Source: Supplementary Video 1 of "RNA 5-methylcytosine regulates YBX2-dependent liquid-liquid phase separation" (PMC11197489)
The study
YBX2 is a Y-box protein abundant in testis. The authors test whether it binds RNA carrying 5-methylcytosine, and study the phase behaviour of the protein, both purified in solution and tagged in cultured cells.

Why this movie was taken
It is part of the basic description of YBX2 droplets. The file has no descriptive caption, and the text's video numbering does not fit it well (the text cites Video S1 for GFP-YBX2 in cells). From the red colour and the absence of visible cells, it is most likely purified full-length mouse YBX2 fused to RFP, made in E. coli and imaged on a slide. Red is then the YBX2 fusion protein; black is the surrounding solution. Protein and salt concentrations are not given for this movie. Single panel. The yellow number is the clock, 0 to 188, unit not printed (probably seconds). Scale bar 10 µm.

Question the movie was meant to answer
How do YBX2 droplets behave over time, in position, shape, size and number?

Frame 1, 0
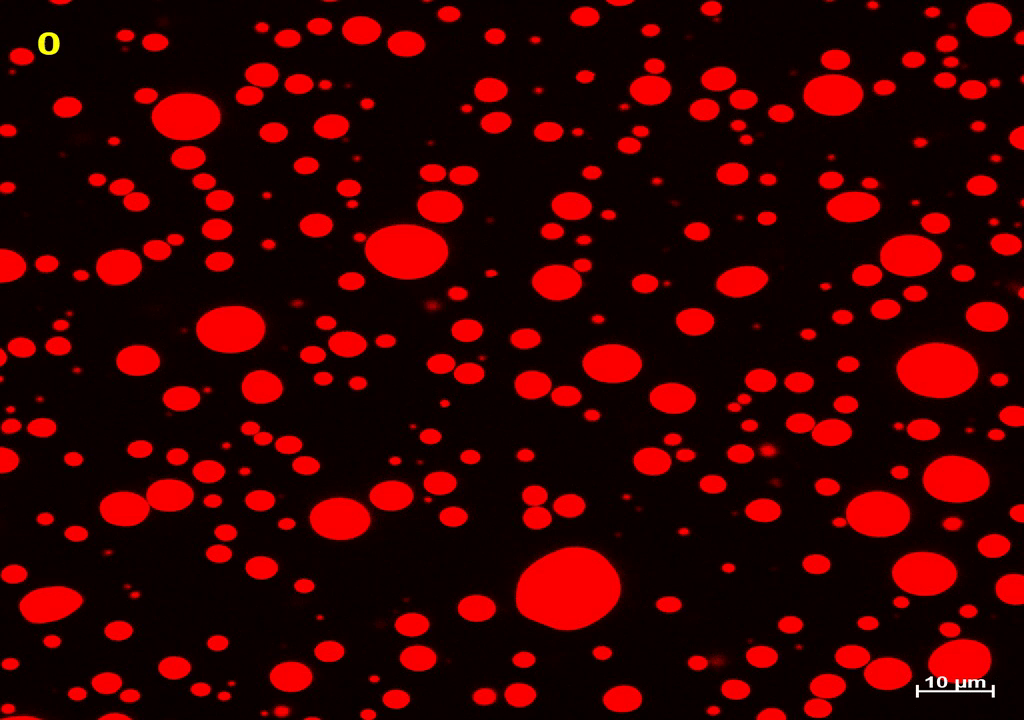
YBX2 has probably separated here into two coexisting liquids: droplets packed with the RFP fusion and a dilute solution that is almost dark between them. In male germ cells, YBX2 masks stored mRNAs, mainly by holding back their translation; a role in stabilising them is debated [PMC4672889]. In its relative YBX1, a disordered, charged C-terminal tail next to the cold-shock domain drives the purified protein to condense through tyrosines and basic residues [PMC8612733], so YBX2 may condense in a similar way. If this is the purified protein, as seems likely, no cell machinery is present, so the movie tests what the protein does by itself: whether droplets drift, meet, fuse and relax as liquids do, or stick like gels.

At clock 0 condensation is already well advanced. Some 260 smooth-edged droplets range from about a micrometre to roughly 14 µm across, a spread that suggests earlier growth and merging, though one frame cannot show which. Nearly all share the same sideways flattening of about 1.4-fold, an image stretch, so it should not be read as droplet deformation. A few depart from it, including the largest, angular droplet and some tilted ovals; these may be relaxing after fusion or pinned to the glass. Several neighbours nearly touch yet remain separate. Faint, blurred spots are probably droplets still suspended above the focal plane, a possible supply for later growth.

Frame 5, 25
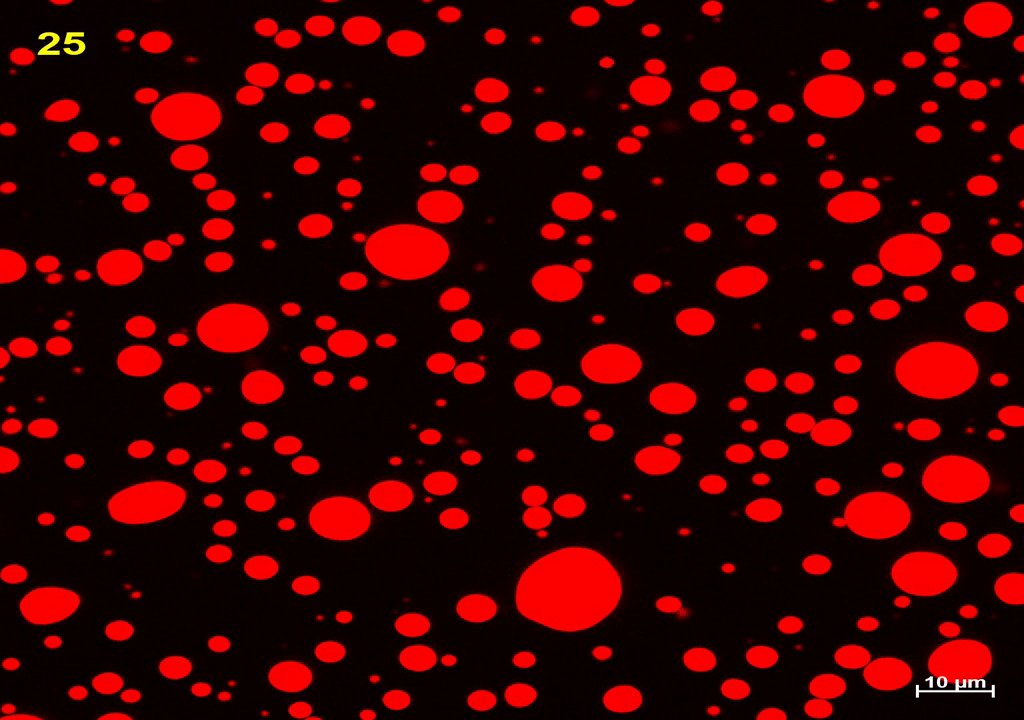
YBX2 droplets are behaving as viscous liquids that grow by merging. Two of the larger neighbours, each about 6 µm across and touching at the start, stayed distinct until clock 13, were one smooth elongated body by 19, and had shortened from about 11 to 10 µm by 25. Surface tension probably pulls the joined mass toward a rounder shape while the protein network's viscosity, and perhaps drag from the glass, slows it. A pair of droplets of about 2 µm had already merged by clock 6 and was close to round by 13, as expected if relaxation time grows with size, although it then kept a slight tilt.

The suspended supply is real: several blurred spots sharpened into new droplets among the settled ones, most likely by sinking to the glass. One came into focus and then merged with a neighbour, leaving a tilted oval. Another pair, of about 5 and 3 µm, lay side by side at 6 and 13 and was one body by 19. Arrivals therefore add droplets while fusion removes them. Most settled droplets barely move, and many close neighbours remain separate, so contact, rather than any inability to fuse, probably limits merging.

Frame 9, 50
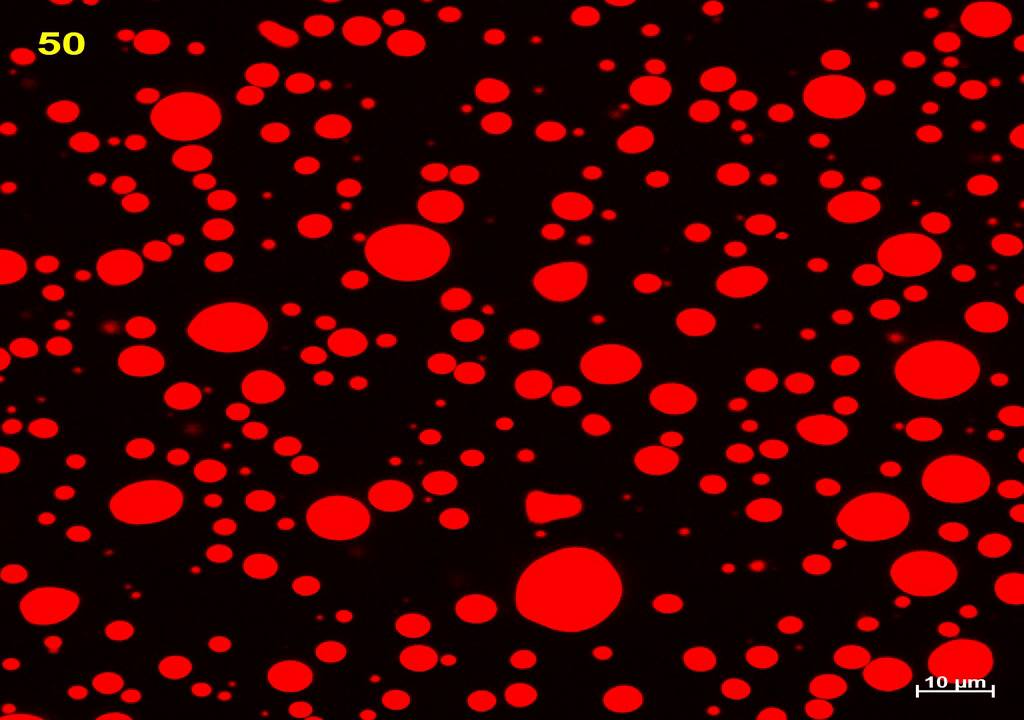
YBX2 droplets are now coarsening through successive fusions, and one fusion can set up the next. Below the middle of the field, two stacked droplets of about 3.5-4 µm had joined by clock 31. As surface tension shortened and widened the new body, its side met a third droplet. The two sat in apparent contact at 38 and 44, then formed one waisted mass by 50. That delay suggests that, besides contact, draining the thin solution film between droplets also limits merging, though a gap too small to resolve would look the same.

Suspended droplets also feed growth directly: one appeared beside a 9 µm droplet at 31, had become its pointed end by 38, and was largely smoothed in by 50. Other new arrivals simply settled in gaps, partly replacing the droplets lost to fusion.

Fusion makes the large steps in size, but a slower change runs beneath it. Isolated droplets narrower than 2 µm have shrunk by about 4% since clock 0 and the faintest dots have dimmed, while those wider than 3 µm have widened by 2-3%. Molecules passing from small droplets to large ones would do this, but so would a slow shift of focus, because an optical slice higher above the glass cuts small droplets narrower and large ones wider. The largest angular droplet keeps its outline, which favours pinning to the glass over active relaxation.

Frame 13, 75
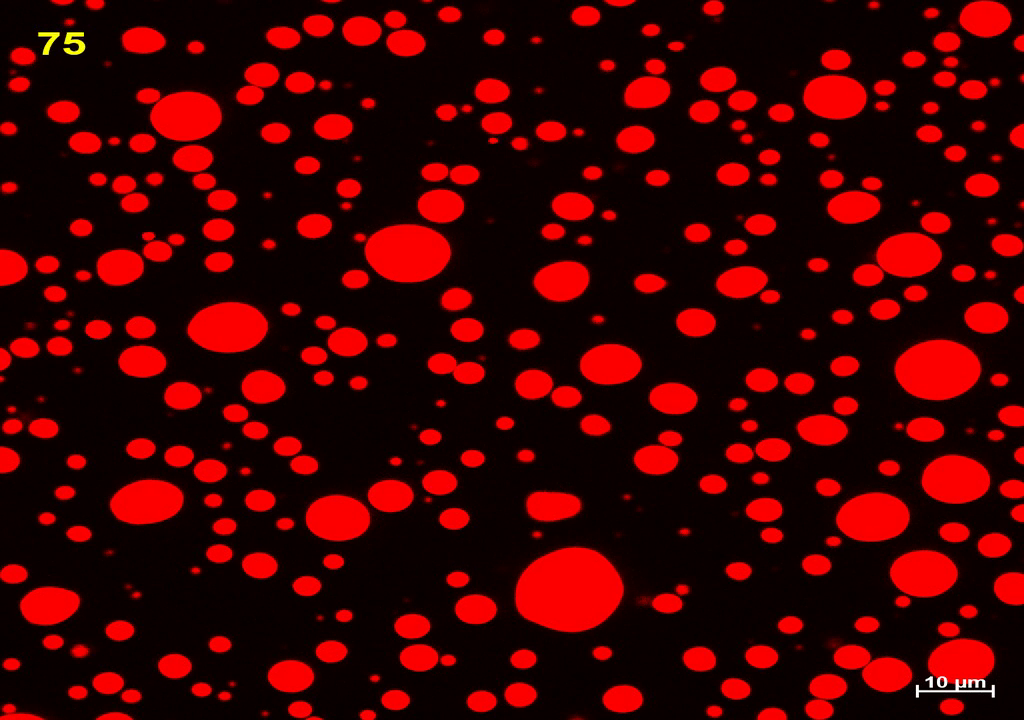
YBX2 droplets are now being added faster than fusion removes them. More than ten settled into gaps while only a handful of fusions occurred, so the population at the glass is growing even as some members enlarge. Landing is not instant: left of the second-largest oval in the left half, a blurred droplet sharpened at 63, shifted by more than a micrometre at 69, and was back near its first position by 75. Newly settled droplets can thus still jiggle by Brownian motion before the glass holds them.

Motion can also create the contacts that fusion needs. To the right of the largest droplet, a blurred droplet of about 2 µm closed on a smaller neighbour and was one body with it by 69. Near the top, an arrival that had come to rest beside a 5 µm droplet by 56 stayed distinct at 63, had fused by 69, and by 75 survived only as a rounded corner.

Relaxation is uneven. One irregular droplet near the top, just formed by fusion at 50, became almost round by 63. The three-droplet mass quickly lost most of its waist, but has stayed about 7 µm long and flat-ended since 56. Because other droplets still flow readily, local pinning to the glass probably explains this better than general hardening.

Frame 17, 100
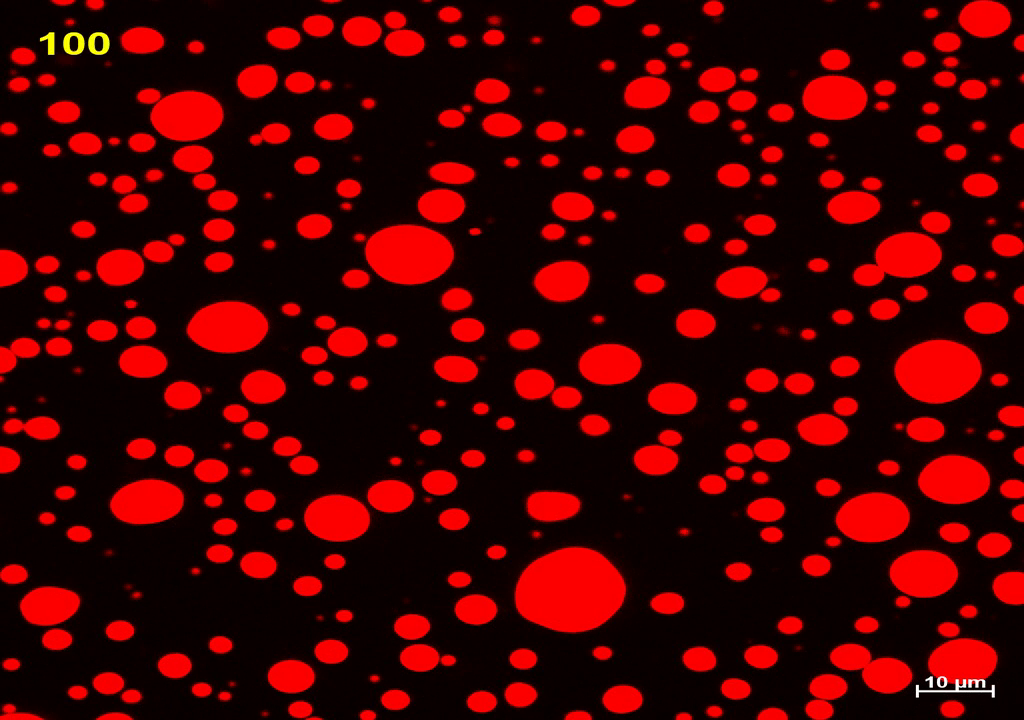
YBX2 droplets are still fluid, and the slow step for neighbours is now clearly starting a fusion rather than completing it. Two pairs of droplets of about 3.5-4 µm, one above the 6 µm droplet near the largest droplet in the upper half and one near the centre, stayed apparently touching but distinct from 75 to 88. By 94 each was a single elongated body, with little visible approach beforehand. This supports the idea that a thin solution film, perhaps maintained by charge repulsion, must drain or rupture first, though sub-resolution gaps remain possible.

Once joined, the protein flows readily: a small arrival seen at 88 was a droplet's blunt end by 94 and nearly smoothed in by 100. The twin pairs already differ, however: by 100 the central one is about 1.25 times as long as wide and the upper one still about 1.5 times. Two near-equal volumes of the same liquid should relax alike, so local drag or pinning at the glass is a likelier brake than hardening.

Roughly fifteen small droplets also settled in gaps, outnumbering fusions. Isolated droplets wider than 3 µm keep widening, now by about 3-7% since the start, and those under 2 µm keep narrowing. Uptake of suspended droplets or dissolved protein, spreading on the glass and a slow focus shift could all contribute.

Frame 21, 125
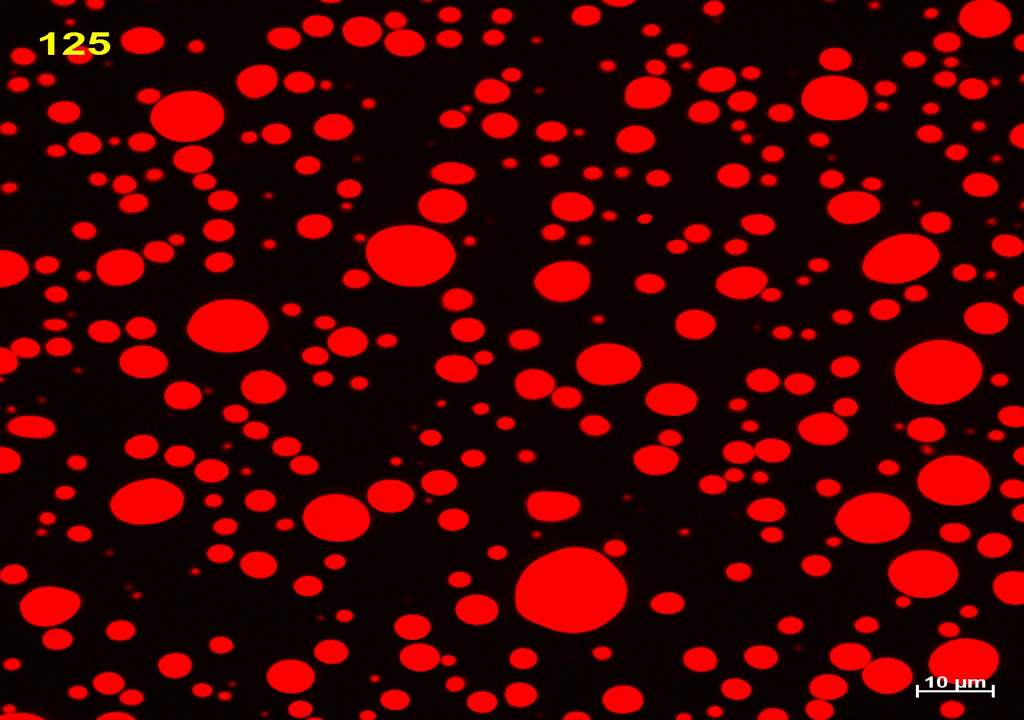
YBX2 droplets still flow enough to join, but their final rounding at the glass is incomplete. In the upper right, a droplet of about 4 µm touching an 8-9 µm neighbour at 100 had become the narrow end of a single pear-shaped body by 106. By 113 that body was a smooth egg, and it then stayed tilted and barely changed through 125. Surface tension is strongest at the sharply curved neck, so it erases the joint first; the gentler curvature left behind pulls weakly and may be held by contact with the glass.

A second pair, at the left edge, had fused by 106 yet remained a body about 6 µm long and 4 µm wide at 125. The twin pairs that joined at 94 have also parted ways: the central body is nearly round, while the upper one, similar in volume, has stalled at about 1.4 times as long as wide since 113. Size and age are nearly matched there, so a local cause such as pinning is likelier than general hardening, though gradual stiffening is not excluded.

Suspended droplets keep arriving, about ten this time, still outnumbering fusions. One came into focus beside the largest droplet by 119 but had not merged by 125, so close approach alone does not ensure prompt fusion.

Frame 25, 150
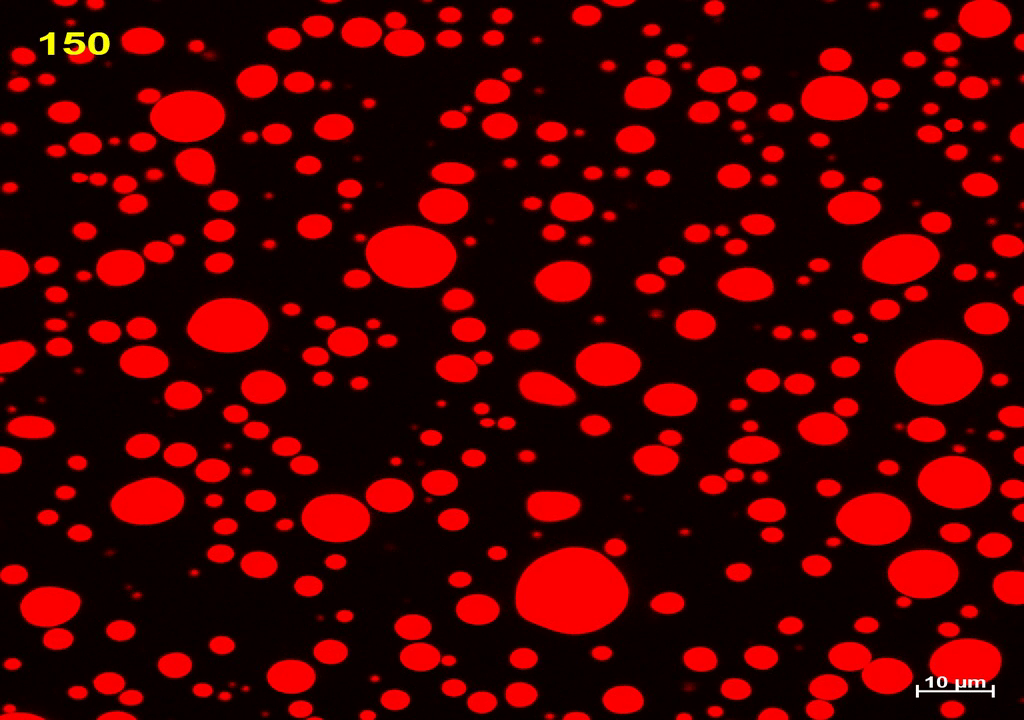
YBX2 droplets have coarsened in a burst, with at least five neighbouring pairs fusing. Two droplets of about 4 µm, right of centre, had become one waistless body by 131 and shortened through 150. A 2 µm droplet beside a 6-7 µm neighbour had become its blunt corner by 144 and was mostly smoothed in by 150. This argues against general hardening. By contrast, a centre pair of about 5 and 4 µm had joined by 138 but remained a tilted pear at 150, again consistent with drag or pinning at the glass.

Seven or so new small droplets settled in gaps, so gains and losses are now closer to balance.

Contact can also be undone before fusion starts. Near the centre of the upper half, a droplet of about 2.5 µm that lay against a larger neighbour at 125 had moved off by 131, slightly out of focus, and what is probably the same droplet came to rest about 3.5 µm from its first position by 150. A smaller in-focus droplet beside it left its spot and faded. Adhesion probably takes time, and Brownian motion can still move droplets that are in focus but not yet anchored.

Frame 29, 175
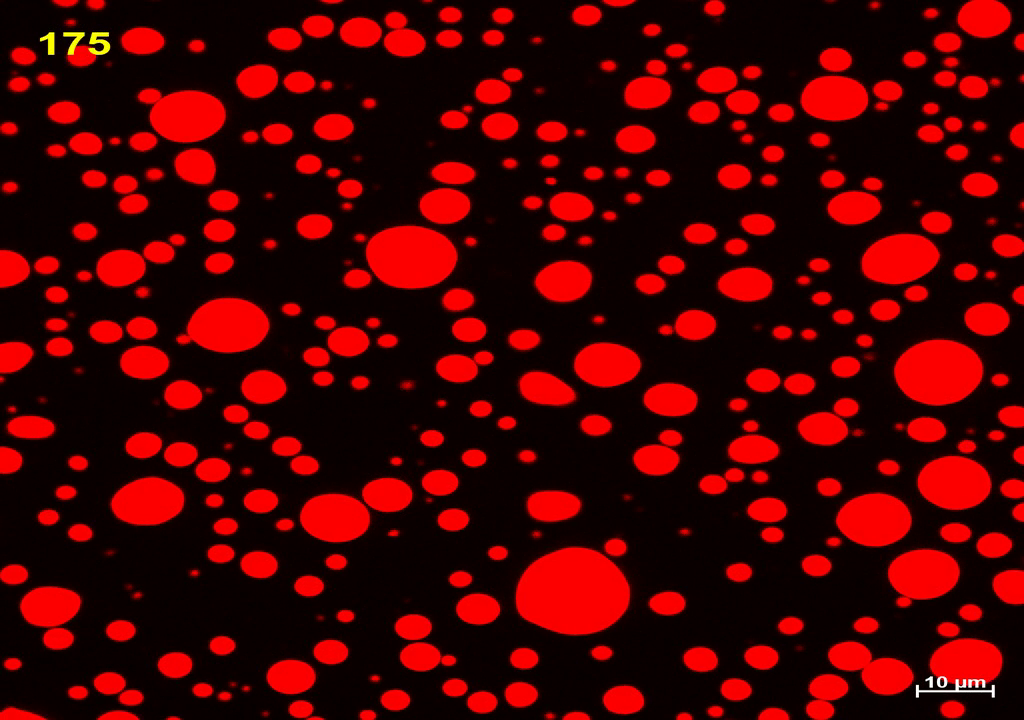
YBX2 droplets still fuse and flow, but how far a merged body rounds up depends on where it sits more than on its size. Above and right of centre, droplets of about 3.5 and 2 µm were a waisted body by 156 and a smooth oval by 163, nearly round by 175. The nearby 7-8 µm pear, joined by 138, is now creeping, from about 1.54 to 1.45 times as long as wide since 150. The upper twin that joined at 94 is only 5.4 µm long yet has not changed measurably, while the 9 µm body from the first large fusion is still slowly rounding. Viscous relaxation time in a simple liquid scales with size, so this order does not fit viscosity alone; pinning to the glass remains the best guess. Stiffening limited to some droplets would look similar.

Brownian motion now visibly brings partners together. In the upper right, a blurred droplet lay between two neighbours at 163, touched one at 169, and was absorbed by 175. Another wandered for over 20 clock units before ending against a 5 µm droplet, still unmerged.

Roughly eight small droplets arrived against about four fusions, so settling again outpaces merging, although most established droplets stayed put.

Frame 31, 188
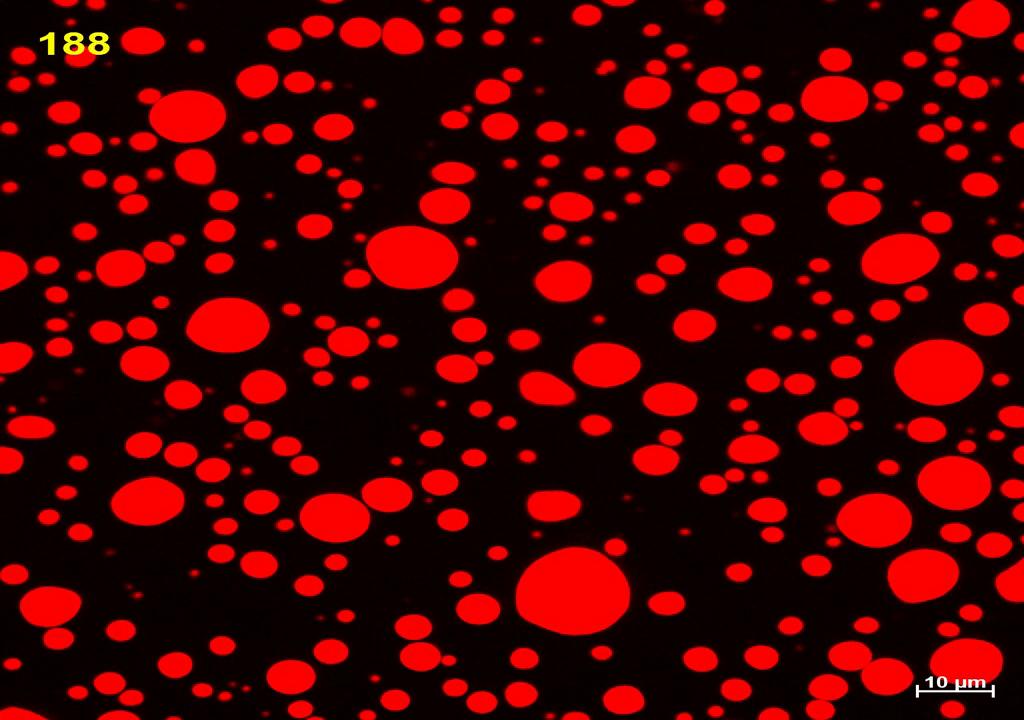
YBX2 droplets are still liquid enough to fuse at the end of the movie, and even long-settled ones can take part. At the top, droplets of about 5 and 3 µm, still distinct at 175, were one pointed body by 181 and a tilted egg by 188. In the lower right, a 2 µm droplet became the corner of its 9 µm neighbour by 181 and by 188 survived only as a broad, blunt corner. Surface tension thus still removes sharp curvature first, which weakens the case for stiffening of older droplets. The 7 µm pear and the largest droplet keep their outlines, as pinning predicts.

A small droplet touching the 5 µm droplet right of centre, probably the earlier wanderer, was gone by 181, most likely absorbed; so was a recent arrival that touched the 10 µm droplet in the left half at 175. At least four fusions now match or exceed the few clear arrivals.

Overall, YBX2 behaves as a viscous liquid: small droplets drift and settle, larger ones mostly stay put, and fusion makes the big steps in size, with settling replenishing the population. Larger droplets also widen slowly without a visible partner, by about a tenth over the movie, so fusion is not the whole of their growth.

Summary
YBX2, probably the purified RFP fusion without cells, exists here as protein-dense droplets in a dilute solution. Weak contacts between its disordered tails probably hold them together, as the C-terminal tail does in its relative YBX1 [PMC8612733]. At clock 0 condensation is already advanced, so nucleation is not seen. Suspended droplets sharpen into focus, most likely by settling on the glass, and fill the gaps throughout.

Established droplets grow in large steps by fusion. A pair of about 6 µm droplets became one body by 19, three smaller ones joined by 50, and a burst of at least five fusions fell between 125 and 150. Fusion continued to 188. Surface tension erases sharp necks first, often within one or two frames. Some merged bodies then stop short of round, large and small alike: the three-droplet mass looks almost the same at 100, 150 and 188, probably pinned to the glass.

Beneath the fusions, isolated droplets wider than 3 µm slowly widen, while those under 2 µm narrow and dim until about 125 and then hold steady.

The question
The movie answers this clearly in description, partly in mechanism. Position: most settled droplets barely move, about 0.3 µm net over the whole movie, while small unanchored ones wander (163-175). Shape: fused droplets smooth within a few clock units (156-163), but some stay tilted or elongated (100, 150, 188). Size: fusion makes the big steps (0 against 50; 100 against 150), with slow widening of the larger droplets, about 5% for 3-4 µm droplets and 10-12% above 4 µm. Number: fusion removes droplets, but arrivals exceed fusions in most intervals, so about 300 lie in focus at 188 against about 260 at 0, and they cover about 24% of the field instead of 18%. The total in the sample is unknown, because suspended droplets are mostly out of view. YBX2 therefore behaves as a viscous liquid. Without clock units, viscosity cannot be estimated; molecular exchange and RNA dependence were not tested.

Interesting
First, apparent contact does not ensure fusion. In the lower left, an 8 µm and a 5-6 µm droplet stay side by side from 0 to 188, and near the centre of the upper half a small droplet lay against a neighbour at 125 and then moved away. A charged surface or trapped solution film could resist fusion, or pinning could hold a tiny gap. The persistence is clear; the cause is not. Varying salt, imaging the gap at higher resolution and using non-stick glass would help.

Second, the slow change depends on size: every isolated droplet above 3 µm that could be followed widened, and every one under 2 µm narrowed, by about a tenth. Transfer of molecules from small to large droplets would give this pattern, but the small ones should then shrink ever faster and vanish; instead they levelled off after 125. A slow focus shift explains the small ones better. The large ones kept widening after 125, so they probably also gain material, from above or from solution, or spread on the glass. I am fairly sure of the widening, unsure of its source. Z-stacks measuring volume would separate these.

Third, rounding differs between merged bodies of the same size and age. Two pairs of 3.5-4 µm droplets both fused by 94; by 188 the one above the 6 µm droplet in the upper half is still about 1.4 times as long as wide, while the one near the centre had almost rounded by 150. The first large body, over 9 µm long, also came closer to round. Viscosity alone cannot give this order, so I favour pinning; local stiffening remains possible. Photobleaching recovery in stalled and round droplets, plus coated glass, would test both.

